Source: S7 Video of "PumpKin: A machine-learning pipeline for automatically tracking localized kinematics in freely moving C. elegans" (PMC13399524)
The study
The authors build software to measure pharyngeal pumping (feeding movements of the grinder, a structure in the pharynx) in freely moving, unlabelled C. elegans. One Faster R-CNN detector finds the pharyngeal bulb, the part of the pharynx containing the grinder; a 250 x 250 pixel region around it is cropped, and a second detector looks for the grinder there.

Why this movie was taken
It is an additional example of the first detector's output, on a single day 1 adult moving on agar. Brightfield, one panel, no fluorescence; the small blue-green box is drawn by the software to mark its pharyngeal bulb detection. The strain (N2 wild type or eat-2 mutant) and prior feeding (fed or starved for 1 h) are not stated for this file. Recordings were made on a stereomicroscope at 6.3x, 3840 x 2160 pixels, 22 frames per second, for 30 s; this copy is smaller. No clock or scale bar. In recordings with much worm movement the plate was moved by hand to keep the worm in view, so the background may shift.

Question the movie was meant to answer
Where does the detector place the pharyngeal bulb in each frame as the worm and plate move?

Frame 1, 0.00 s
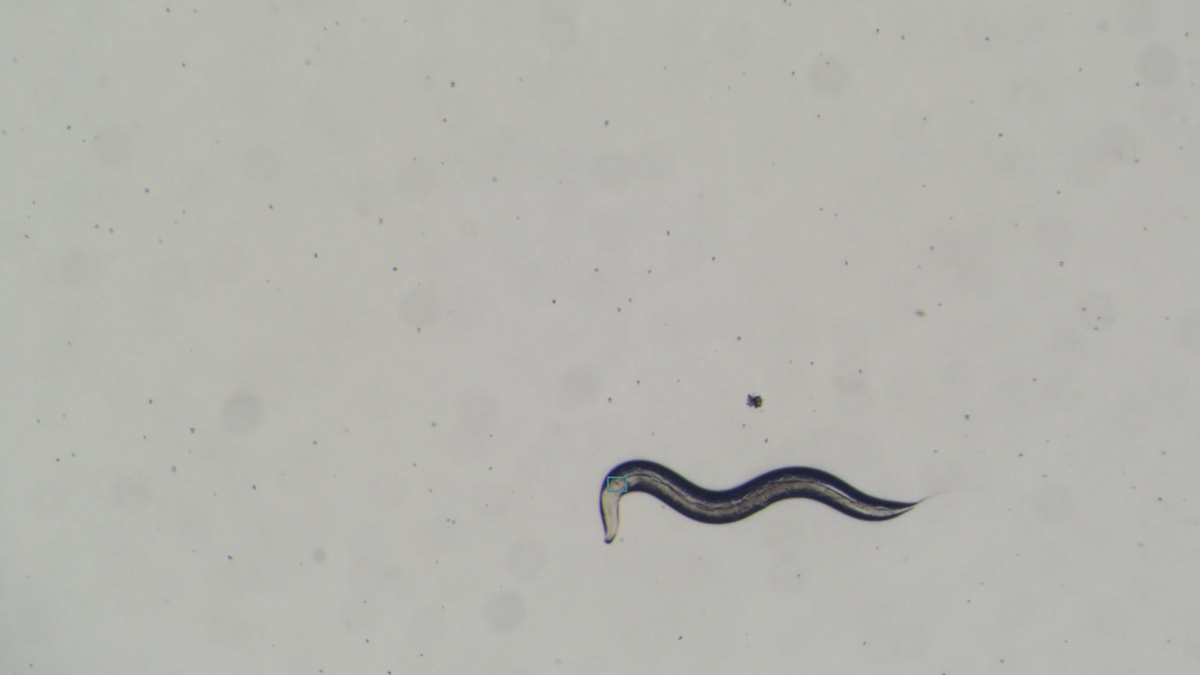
This adult worm runs two rhythmic muscle systems at once, one for crawling and one for feeding. Body wall muscle, contracting alternately on the dorsal and ventral sides, bends the animal against the agar. The pharynx, a separate muscular tube in the head, sucks in bacteria and passes them back to the terminal bulb, where the cuticular plates of the grinder crush them before they enter the intestine. From other work, MC neurons pace pumping through acetylcholine receptors that require EAT-2, so wild-type worms pump about four times per second on food, while eat-2 mutants pump much more slowly. The experiment asks whether the bulb can be found while locomotion keeps moving and bending the head, a prerequisite for measuring pumping.

Here the body holds the S-shaped wave of a crawling worm, tapering to a thin tail, and the head is flexed almost at right angles to the trunk, probably a deep head swing or the start of a turn. Direction of travel cannot be read from one frame. The pharyngeal region looks pale beside the denser trunk, and the detector box sits at its rear, within the bend, where the terminal bulb should meet the intestine. Grinder motion cannot be judged yet.

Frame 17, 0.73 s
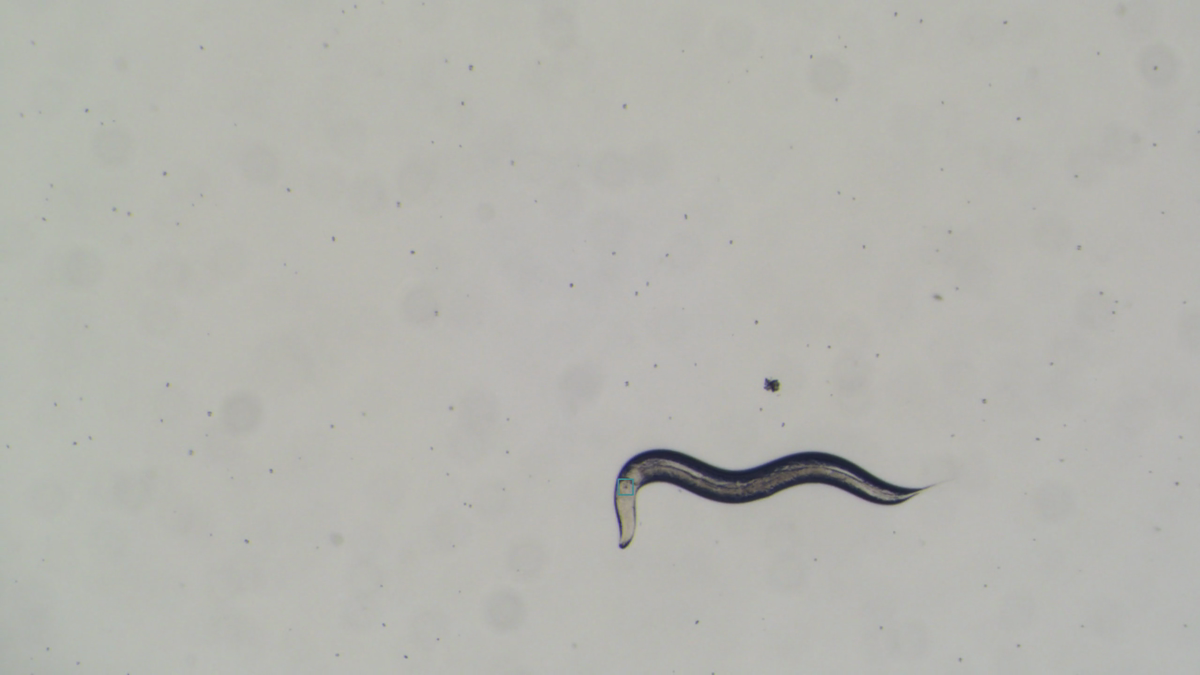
The worm is crawling slowly forward while its head bends and unbends faster than its trunk. Measured against the agar particles, which removes the plate shift, the terminal bulb advances in the head-first direction by about 5% of body length, nearly all of it after 0.4 s. The body bends stay almost fixed to the agar as the trunk slides through them, as expected when dorsal and ventral contractions pass backward with little slip.

The head opens until it is almost straight by 0.18 s, curls back toward its flexed side until the nose hooks inward by 0.36–0.55 s, then straightens again. It does not clearly cross to the opposite side, so inner-side head muscle is probably relaxing and contracting again on a faster rhythm than the trunk, perhaps through head motor neurons such as RMD and SMD, which control foraging head movements in other work (PMC4562599). The near right-angle flexure remains, but it now lies behind the bulb, so it looks like part of the body wave with head movements added; a turn is still possible.

The detector box follows the bulb throughout, and a dark spot inside it is probably the grinder. Pumping cannot be counted at this sampling.

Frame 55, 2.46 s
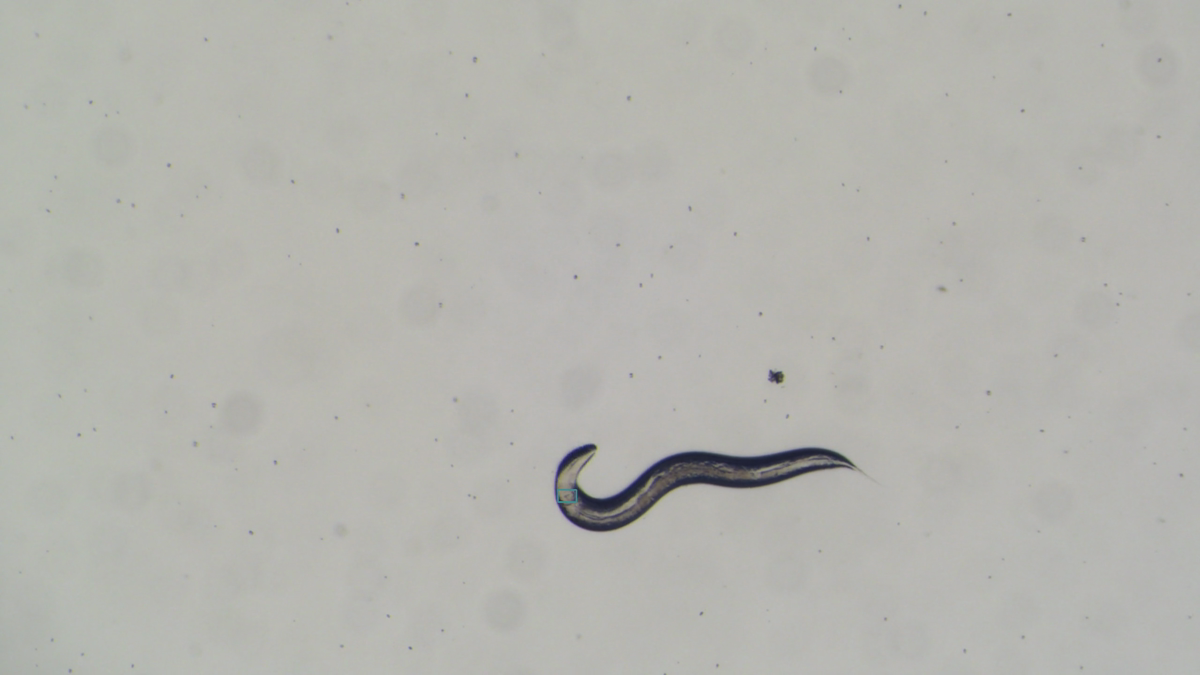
The worm keeps crawling forward and has thrown its next bend to the opposite side. It advances roughly a fifth of a body length past the agar particles, so the muscles driving the wave are still gaining traction. The near right-angle flexure opens as head bending switches sides between 1.00 and 1.32 s. The new bend then stays almost fixed to the agar while the bulb passes through it, supporting the low-slip reading. Progress slows at 1.60–1.87 s and then resumes.

From 1.87 s the head flexes more deeply on this new side, until the nose points back toward the tail. Sustained contraction of the inner-side head and neck muscles, probably driven by SMD motor neurons, would bend the head this way. It could begin a sharp turn or be a deep swing; the nose has not met the trunk, so an omega turn is not established.

The detector holds the bulb through this change of curvature, but pumping remains unresolved.

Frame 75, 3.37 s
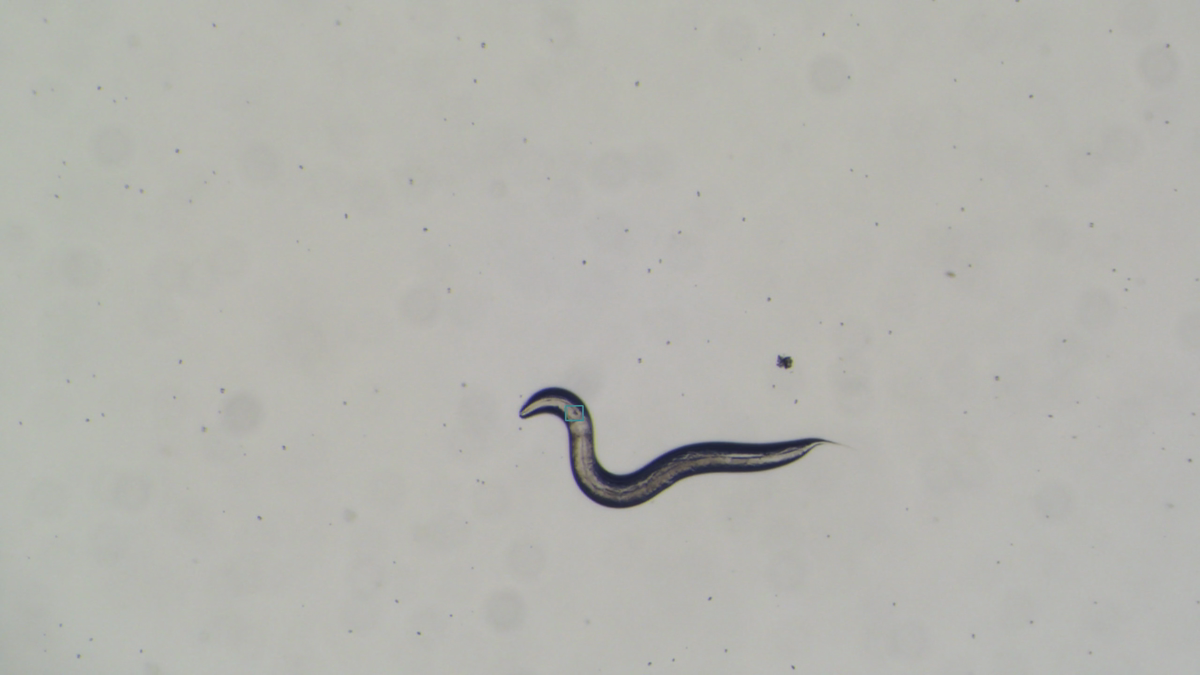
The worm has reversed its head bend, so the deep flexure was a head swing within forward crawling and not the start of an omega turn. The head uncurls from 2.46 s, passes through a shallow S at 2.78 s, and by 2.92 s arches to the opposite side, where it stays until 3.37 s. Inner-side head muscle has probably relaxed while its opponent shortened, as expected if SMD and RMD motor neurons alternate between dorsal and ventral drive. The earlier bend remains behind the bulb, nearly fixed to the agar, as the trunk slides through it.

Measured against the agar particles, the bulb gains about a sixth of a body length, mostly before 3.05 s, then almost stops. The tail also slows, so the whole animal loses thrust for a moment while the head holds its new bend.

The detector keeps the bulb through the reversal. The probable grinder looks clearer at 3.24–3.37 s, but a changed view or focus could explain this, so it does not show a pump.

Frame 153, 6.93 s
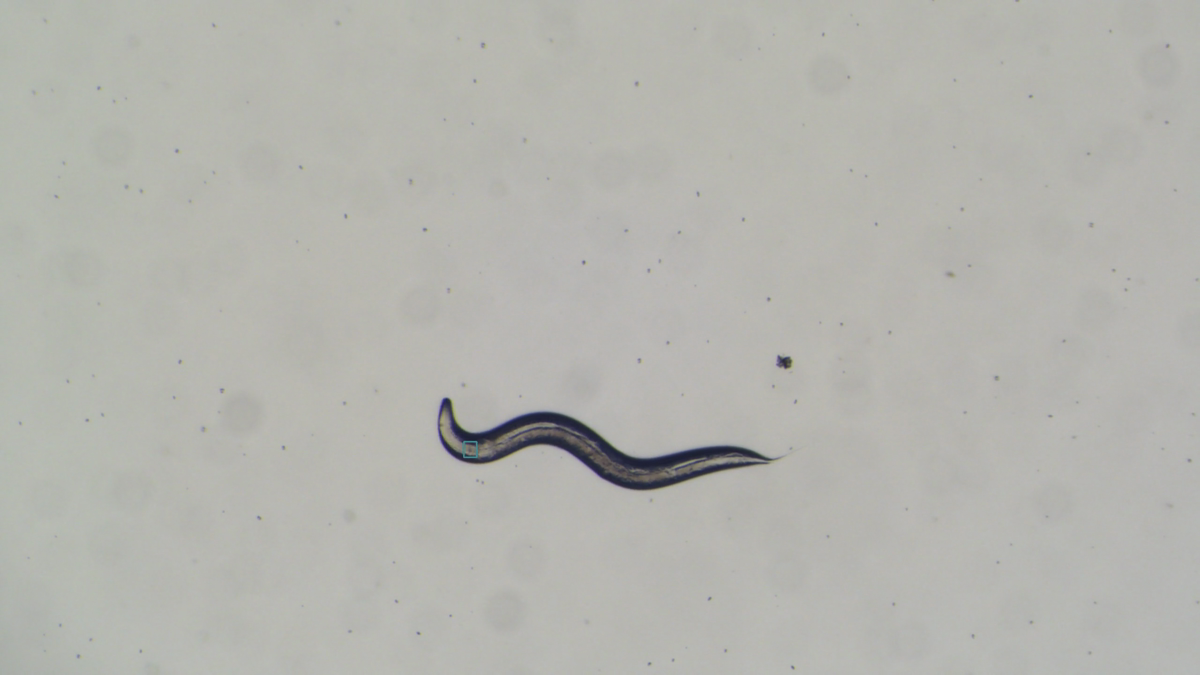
The worm stalls for nearly two seconds, slips backward, then resumes forward crawling and lays down a new bend. The plate stays still, so displacement reads directly. The head curls deepest by about 4.2 s while the trunk creeps forward only slightly. Between about 4.6 and 5.0 s the trunk then slides back by about 5% of body length, taking bulb and tail with it, just as the head unbends until almost straight. This is a brief reversal or slip, too small to tell whether backward command neurons such as AVA acted. The head bends again to the same side by 5.4 s as the trunk regains ground.

Thrust is well established by 5.74 s. The bulb ends almost three-tenths of a body length from where it began, most of it gained before 6.34 s, as it passes through the old bend and the head switches sides. Trunk bends shift only slightly backward, so traction is good. The head hooks on its new side by 6.3 s, straightens by 6.56 s and hooks again by 6.93 s, when the tail has slowed, suggesting again that head and trunk muscles are driven partly independently.

The detection flickers off between about 3.97 and 4.19 s while the head curls, perhaps because the bulb loses contrast against the bent body. Pumping remains unresolved.

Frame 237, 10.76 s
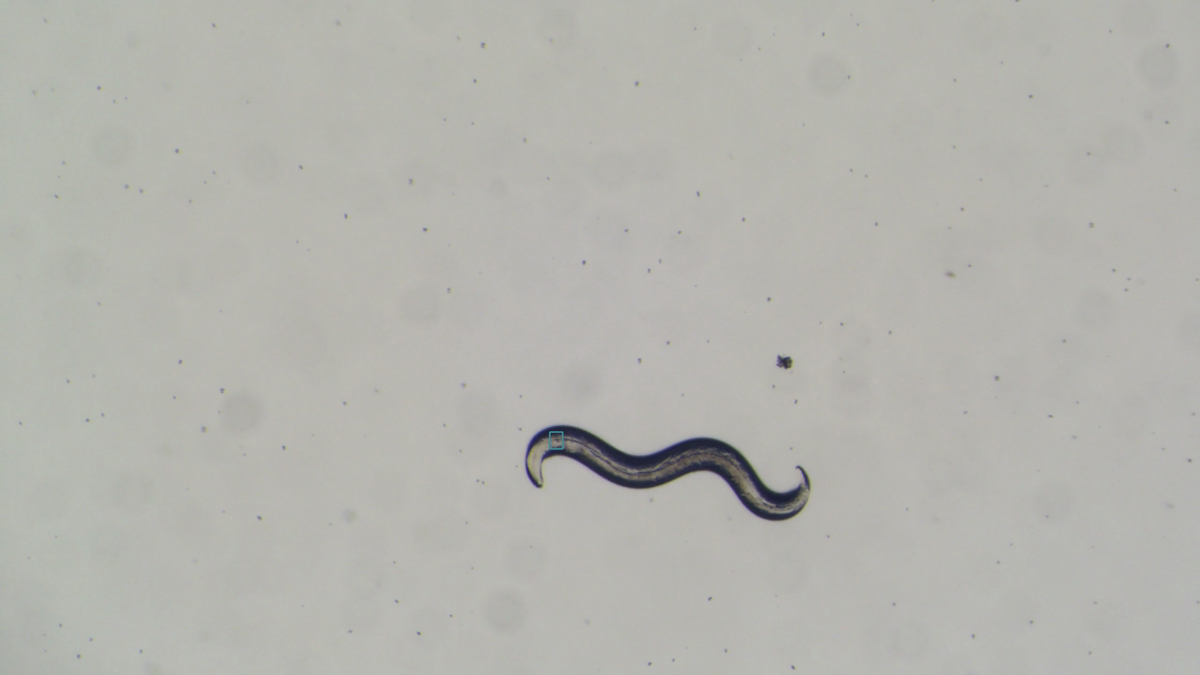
The worm has switched to crawling backward in a short reversal made of three bouts. The plate is still, and the trunk slides tail-first by about a quarter of a body length in all, backing from 7.1 to 7.6 s, again from 8.0 to 8.75 s, and from 9.5 s until about 10.6 s, when it stops. The mid-body bend stays almost fixed on the agar while the trunk slides through it, and new bends form at the tail by 7.57 s and again by 10.12 s. Bending waves now run tail to head, the pattern that AVA and the A-type motor neurons drive in other work (PMC5780044). The tail slowing at 6.93 s came just before this switch.

The head opens and hooks repeatedly on one side, most deeply near 8.0 and 8.8 s, and crosses to the opposite side only after about 10.0 s. That new bend starts near the nose and reaches the bulb by 10.76 s, so it is not the backward wave arriving from the tail. Touch-evoked reversals usually suppress head movements through tyramine (PMC4562599), but tyramine-releasing RIM neurons are active in spontaneous reversals too (PMC8570696), so the head movements do not reveal the trigger. The final curl could precede a turn, but none is established.

The detector fails briefly here. At 8.57 s the box slides forward off the bulb, at 8.66 s it jumps to the tail, and at 8.75–8.84 s it sits well ahead of the grinder, probably on the anterior bulb, as the nose flexes into its hook. It is back on the terminal bulb by 8.94 s. Pale tissue at the tail and the other pharyngeal swelling are perhaps similar enough to mislead it. Pumping remains unresolved.

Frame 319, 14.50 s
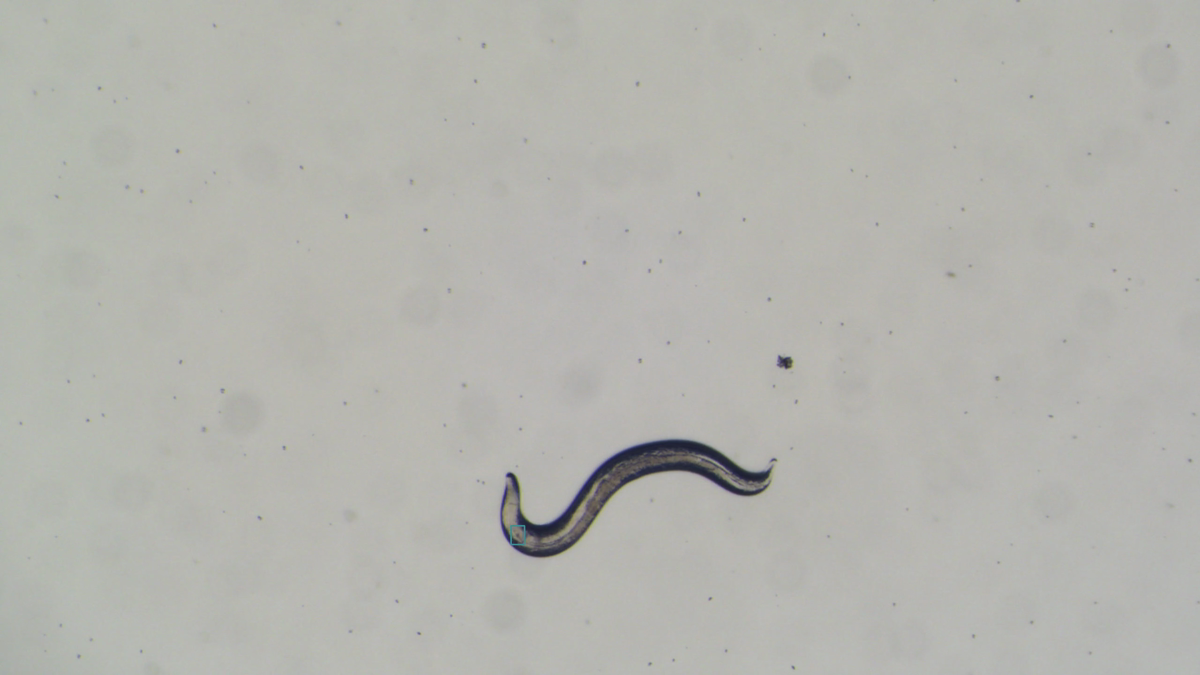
The worm has returned to forward crawling without an omega turn. The trunk turns around early: by 11.99 s it has crept forward by about 6% of body length, sliding through its nearly fixed bends while the tail tip only uncurls. Drive has probably passed from AVA and A-type motor neurons to AVB and B-type, the forward pathway in other work (PMC5780044). Meanwhile the head curls deeper on its existing side, opens briefly at about 11.5 s and curls again, but the nose never meets the trunk.

The tail begins to advance by 12.63 s and moves fastest after 13.86 s. The head uncurls, has switched sides by 12.77 s and hooks the opposite way by 12.95 s. By 14.50 s this new bend lies at and behind the bulb, so head bending now seeds the forward wave. The shallow mid-body bend flattens away, merging its neighbours into one arch, perhaps because the restarted wave overwrites the reversal's pattern. The rear bend drifts headward, so the posterior body slips more than before.

The detector holds the bulb throughout; pumping remains unresolved.

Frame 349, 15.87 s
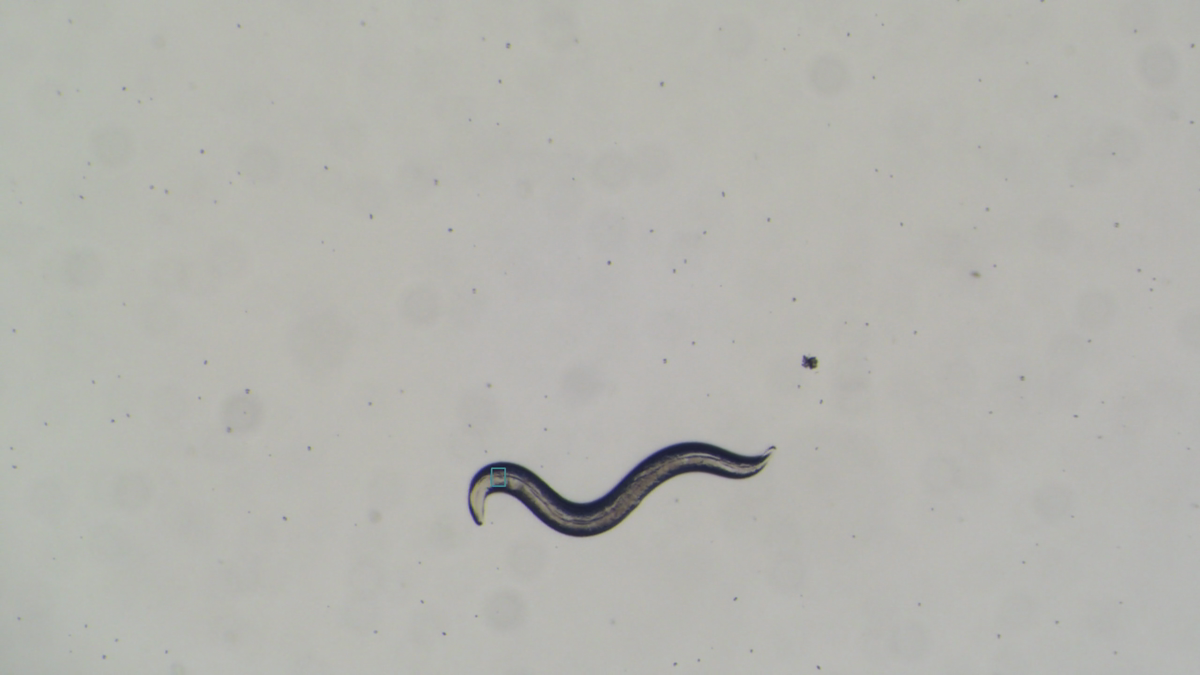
The worm's forward wave is running properly again: the head makes the next bend, and the trunk advances by pushing against the bends already behind it. Relative to the agar particles, the bulb gains about a fifth of a body length, fastest after 15.41 s. The tail gains less than a tenth, so part of the bulb's gain comes from the anterior body opening out.

The head straightens by 14.95 s, then bends to the other side, nose first at 15.18 s and reaching the bulb by 15.64–15.87 s. Activation probably passes backward from head muscle to neck muscle, with stretch sensing in B-type motor neurons carrying the bend onward, as shown elsewhere. The bend behind the bulb shifts slightly tailward, the mid-body arch stays nearly fixed, and the tail bend flattens and drifts headward. Grip is therefore still weakest at the rear.

The detector keeps the bulb through the head reversal. These samples, 0.23 s apart, are about one wild-type pump cycle, too sparse to count pumping.

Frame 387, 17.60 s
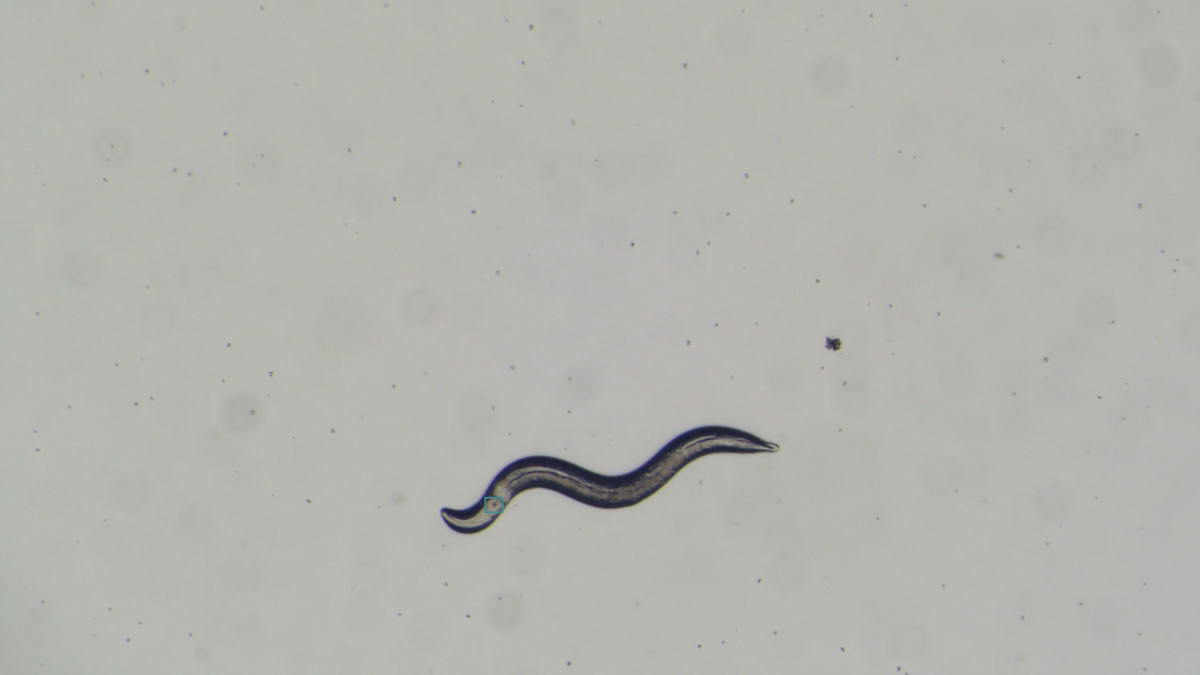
The worm advances in two pushes with a half-second pause between them, then throws its next head bend to the opposite side. Relative to the agar particles, the bulb gains about an eighth of a body length. Until 16.46 s the tail advances too, sliding through the nearly fixed rear bend as its own hook flattens out, so the poor rear grip has eased. Bulb and tail then nearly stop until 17.01 s. In the second push the tail hardly moves, so the bulb's gain comes mainly from the anterior body opening out as the bend behind it shifts slightly tailward.

The head hooks inward, straightens by 16.46 s and curves slightly back during the pause. By 17.33 s the nose flips to the other side, and the arch deepens by 17.60 s. Opposing head muscle has probably taken over, and the renewed advance coincides with this switch, though that does not show it drives the push.

The detector holds the bulb throughout, with the probable grinder visible inside at the end; pumping remains unresolved.

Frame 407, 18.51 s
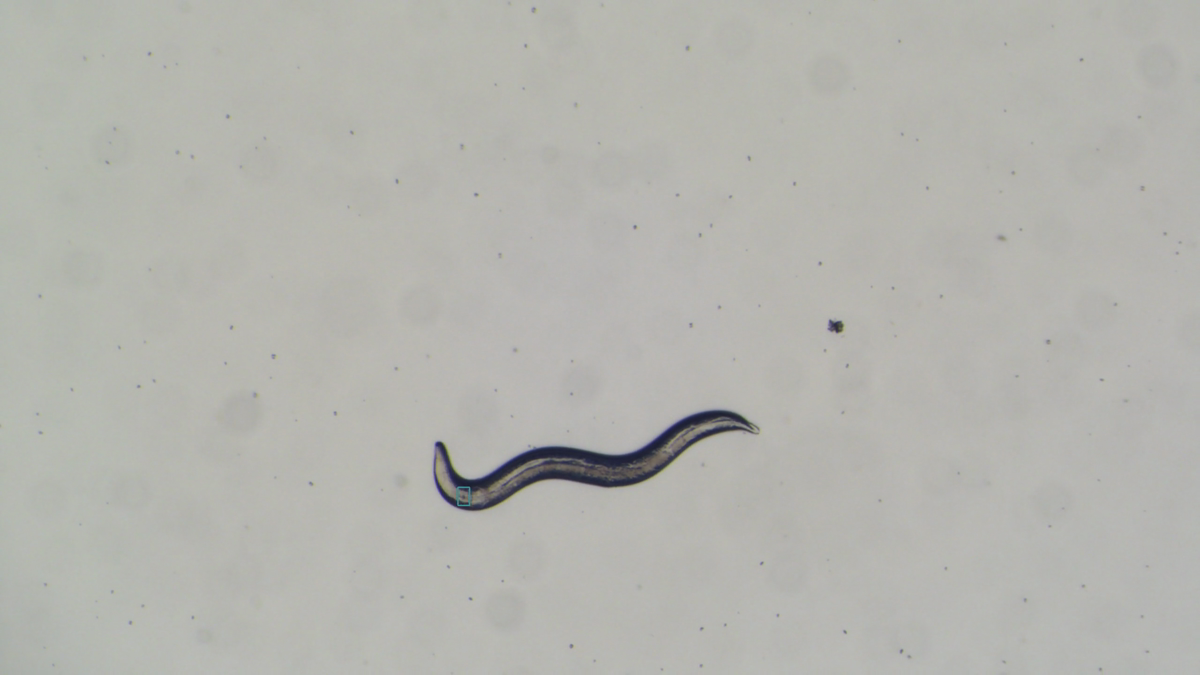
The worm keeps crawling forward, and its tail, which barely moved in the last push, now follows. Against the agar particles, the bulb gains just under a tenth of a body length and the tail about two-thirds of that, mostly after 17.92 s. The mid-body and rear bends stay almost fixed as the trunk slides through them, so the rear no longer grips poorly. The bend just behind the new head bend flattens and shifts slightly tailward.

The head bend also stays nearly in place on the agar while the bulb moves from its rear edge to near its peak, so neck muscle has probably joined the contraction. The nose does something faster: it opens outward by 18.05 s, flexes sharply back to the same side within 0.1 s, then straightens again by 18.33 s before curving inward more gently. Inner-side muscle near the nose probably relaxed and contracted more than once, perhaps through RMD, while the deeper bend persisted.

The detector holds the bulb through this flick; pumping remains unresolved.

